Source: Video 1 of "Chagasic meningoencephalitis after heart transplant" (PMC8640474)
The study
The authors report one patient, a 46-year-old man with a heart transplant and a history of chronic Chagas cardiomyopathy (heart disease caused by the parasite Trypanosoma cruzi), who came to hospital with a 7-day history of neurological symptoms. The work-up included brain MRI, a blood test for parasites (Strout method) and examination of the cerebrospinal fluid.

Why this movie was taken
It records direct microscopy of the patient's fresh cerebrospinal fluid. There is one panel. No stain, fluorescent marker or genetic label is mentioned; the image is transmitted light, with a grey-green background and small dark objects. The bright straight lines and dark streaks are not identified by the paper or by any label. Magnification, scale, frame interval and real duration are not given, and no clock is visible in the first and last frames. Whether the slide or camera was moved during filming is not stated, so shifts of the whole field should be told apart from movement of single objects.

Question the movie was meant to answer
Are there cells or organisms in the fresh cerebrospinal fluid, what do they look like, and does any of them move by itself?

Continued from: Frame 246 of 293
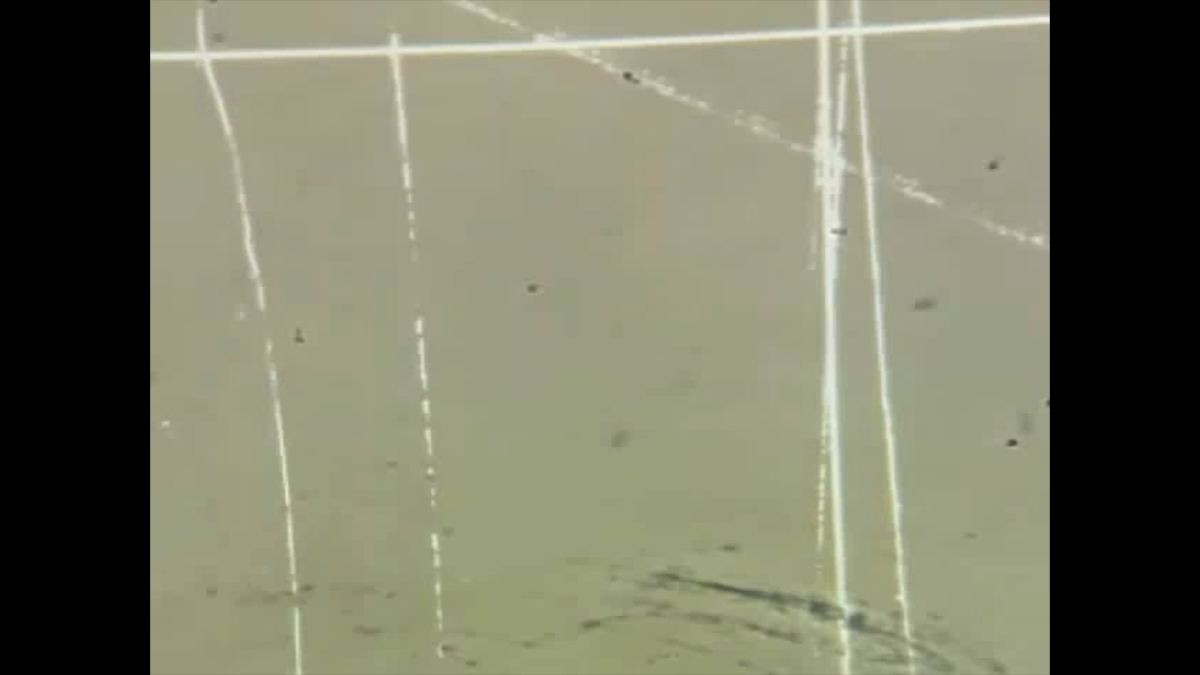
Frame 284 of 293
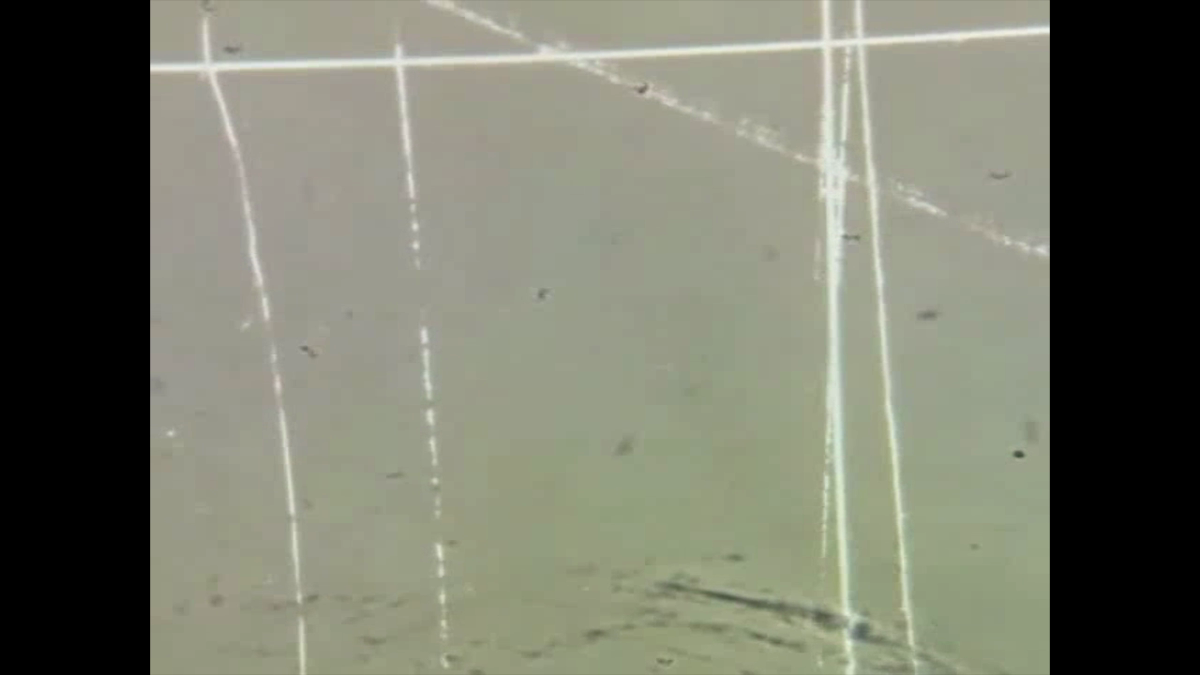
The left-edge body in the cerebrospinal fluid resumes its weak progress but does not keep it up. It opens from upright to a C, then a bar, moving a little more than half a body length farther from its grid line, and drops partway back as it ends in a slanted, S-like outline. Reversing flagellar waves, known in related trypanosomes, could produce such back-and-forth movement, though a local eddy might too.

The upper right-hand body holds its slant at first, pales into a cup, turns upright as a hook, and finally spreads into a broad shallow U. The central body stretches from a compact spot into a shallow bar, then lifts into a hook, and the two-part bar beside the vertical lines lengthens into a longer, wavy bar. The body among the debris streaks sharpens from a faint slant into a Z-like bend, then a low M, so it too is flexing. The one at the right edge has drifted out of view.

The lower right body stays round and dark throughout, so a general gain in contrast cannot explain its neighbours' opening. It is probably pausing or end-on, since it has opened before. Intermittently beating trypomastigotes remain the best reading; no flagellum is resolved, and rolling could contribute.

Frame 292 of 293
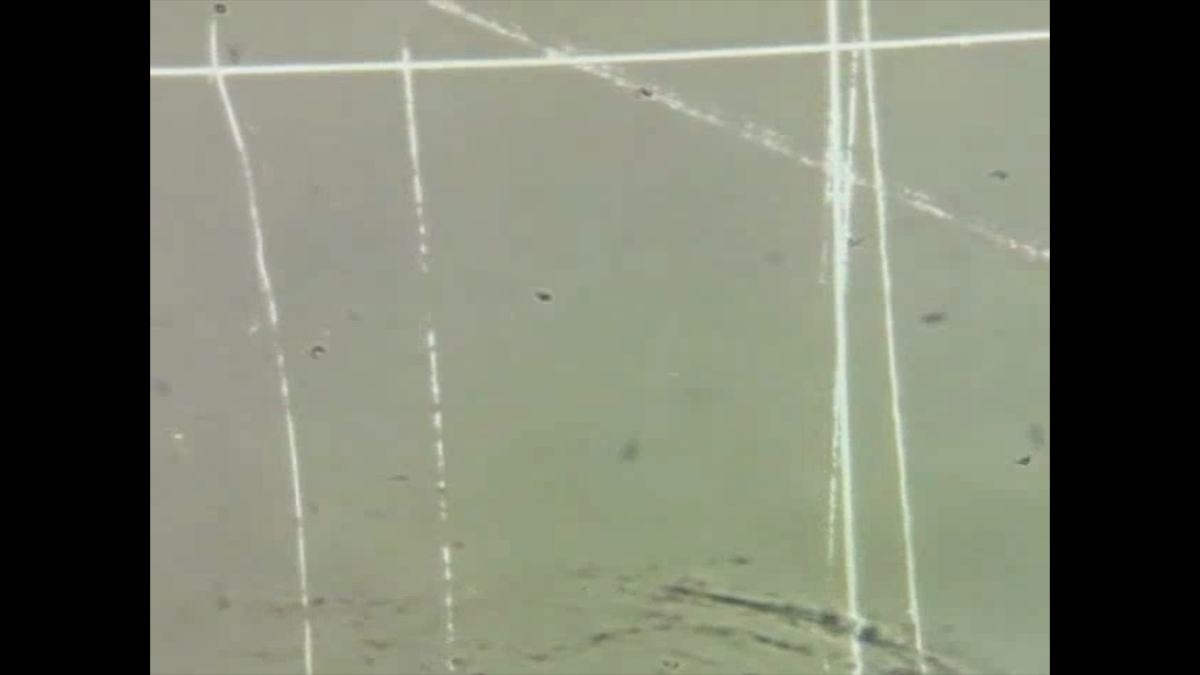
The lower right body in the cerebrospinal fluid opens at last from its round form into a slanted, pointed outline, so it had been pausing or lying end-on, as suspected. The upper right-hand body reverses its curve: the shallow U straightens into a slant, then becomes a hooked arch bent the other way. A bending wave running along a trypomastigote could do this, but so could a rigid crescent rolling over. The central body closes from a hook into a short, dark slant while the left-edge one goes from an S-like slant to a C around a bright centre, and the long bar beside the vertical lines folds into a V. That cell has now been S-shaped, round, C-shaped, straight and folded, a range hard to get from a stiff body.

Travel beyond the shared drift stays at about half a body length or less. To the end, the fluid holds sparse, independently moving, flexible-looking bodies, best explained by trypomastigotes, probably *T. cruzi* reactivated under immunosuppression. With no flagellum resolved, species identity must come from the other tests.

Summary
In a transplant recipient, anti-rejection drugs weaken the T-cell control that keeps *T. cruzi* confined to tissue as amastigotes. In other such patients, bursting host cells release flagellated trypomastigotes, sometimes into the brain. This film does not show that release. It shows sparse, single bodies in the fluid, most compatible with trypomastigotes.

From frame 1 to 32, several change shape, each on its own schedule. Around frames 92–119 a ring-shaped body opens and closes again, and the upper right-hand one passes through S and then single-bend forms at 119–127 and again at 147–153. The lower right body looks inactive from 246 to 284, then opens by 292. The cell beside the vertical lines is S-shaped at the start and stretches, coils and folds to the end, and one among the debris streaks flexes too.

Travel is small. Against the grid and blurred debris, the bodies that stay in view finish within about half a body length of where they began. The left-edge one roams farthest, about one and a half body lengths between extremes; the upper right-hand one and the one over the slanting line make excursions of about one body length and return. The right-edge one leaves the field by about frame 250 with the shared drift. Flagellar beating nearly in place explains this best.

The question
The movie answers partly. It clearly shows separate bodies in the cerebrospinal fluid: eight, dot-, bar-, C-, S- or ring-shaped by turns. Self-movement is probable. Neighbours change in opposite directions while debris keeps its shape and place (frames 32, 139, 147, 206), one body passes from S to a single bend (119–127, 147–153), and the left-edge body travels alone (220–244). Field shift or refocusing cannot explain all of this, but passive turning of curved cells could explain part, especially as the real frame rate is unknown and each picture is stored twice, leaving only about 145 distinct ones. No flagellum, nucleus or kinetoplast is resolved, so trypomastigote is the best interpretation, and *T. cruzi* rests on the patient's history and other tests. In other patients, motile trypomastigotes seen in fresh cerebrospinal fluid are accepted as rapid evidence of reactivation in the brain (PMC12578319).

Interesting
1. Most bodies turn repeatedly yet stay within a body length or two of their places. Cultured *T. cruzi* trypomastigotes follow paths that can be long or highly confined (PMC7522242), and in related African trypanosomes alternating beat directions make free cells tumble (PMC3499580). Here they may also be attached to the glass by one end. I am confident of the confinement but unsure of the cause; a short film of passive particles could look similar. High-speed imaging at higher magnification, gentle flow and an azide-treated or fixed control would separate these.

2. The left-edge body nears its grid line by frame 206, moves away by 244 and farther by about 272, then drops partway back by 284, and activity elsewhere pauses and resumes. This could reflect intermittent or reversing flagellar waves. Confidence is moderate for the movement, low for the mechanism. Tracking cell body and flagellum together, with beads to reveal local flow, would test it.

3. Almost no sharp body keeps a stable blood-cell shape; apparent round cells later opened. In brain reactivation the fluid usually holds extra white cells (PMC12578319), so their apparent scarcity may reflect immunosuppression, but confidence is low from one small field. A differential cell count, Giemsa stain and parasite PCR on the same fluid would test it.

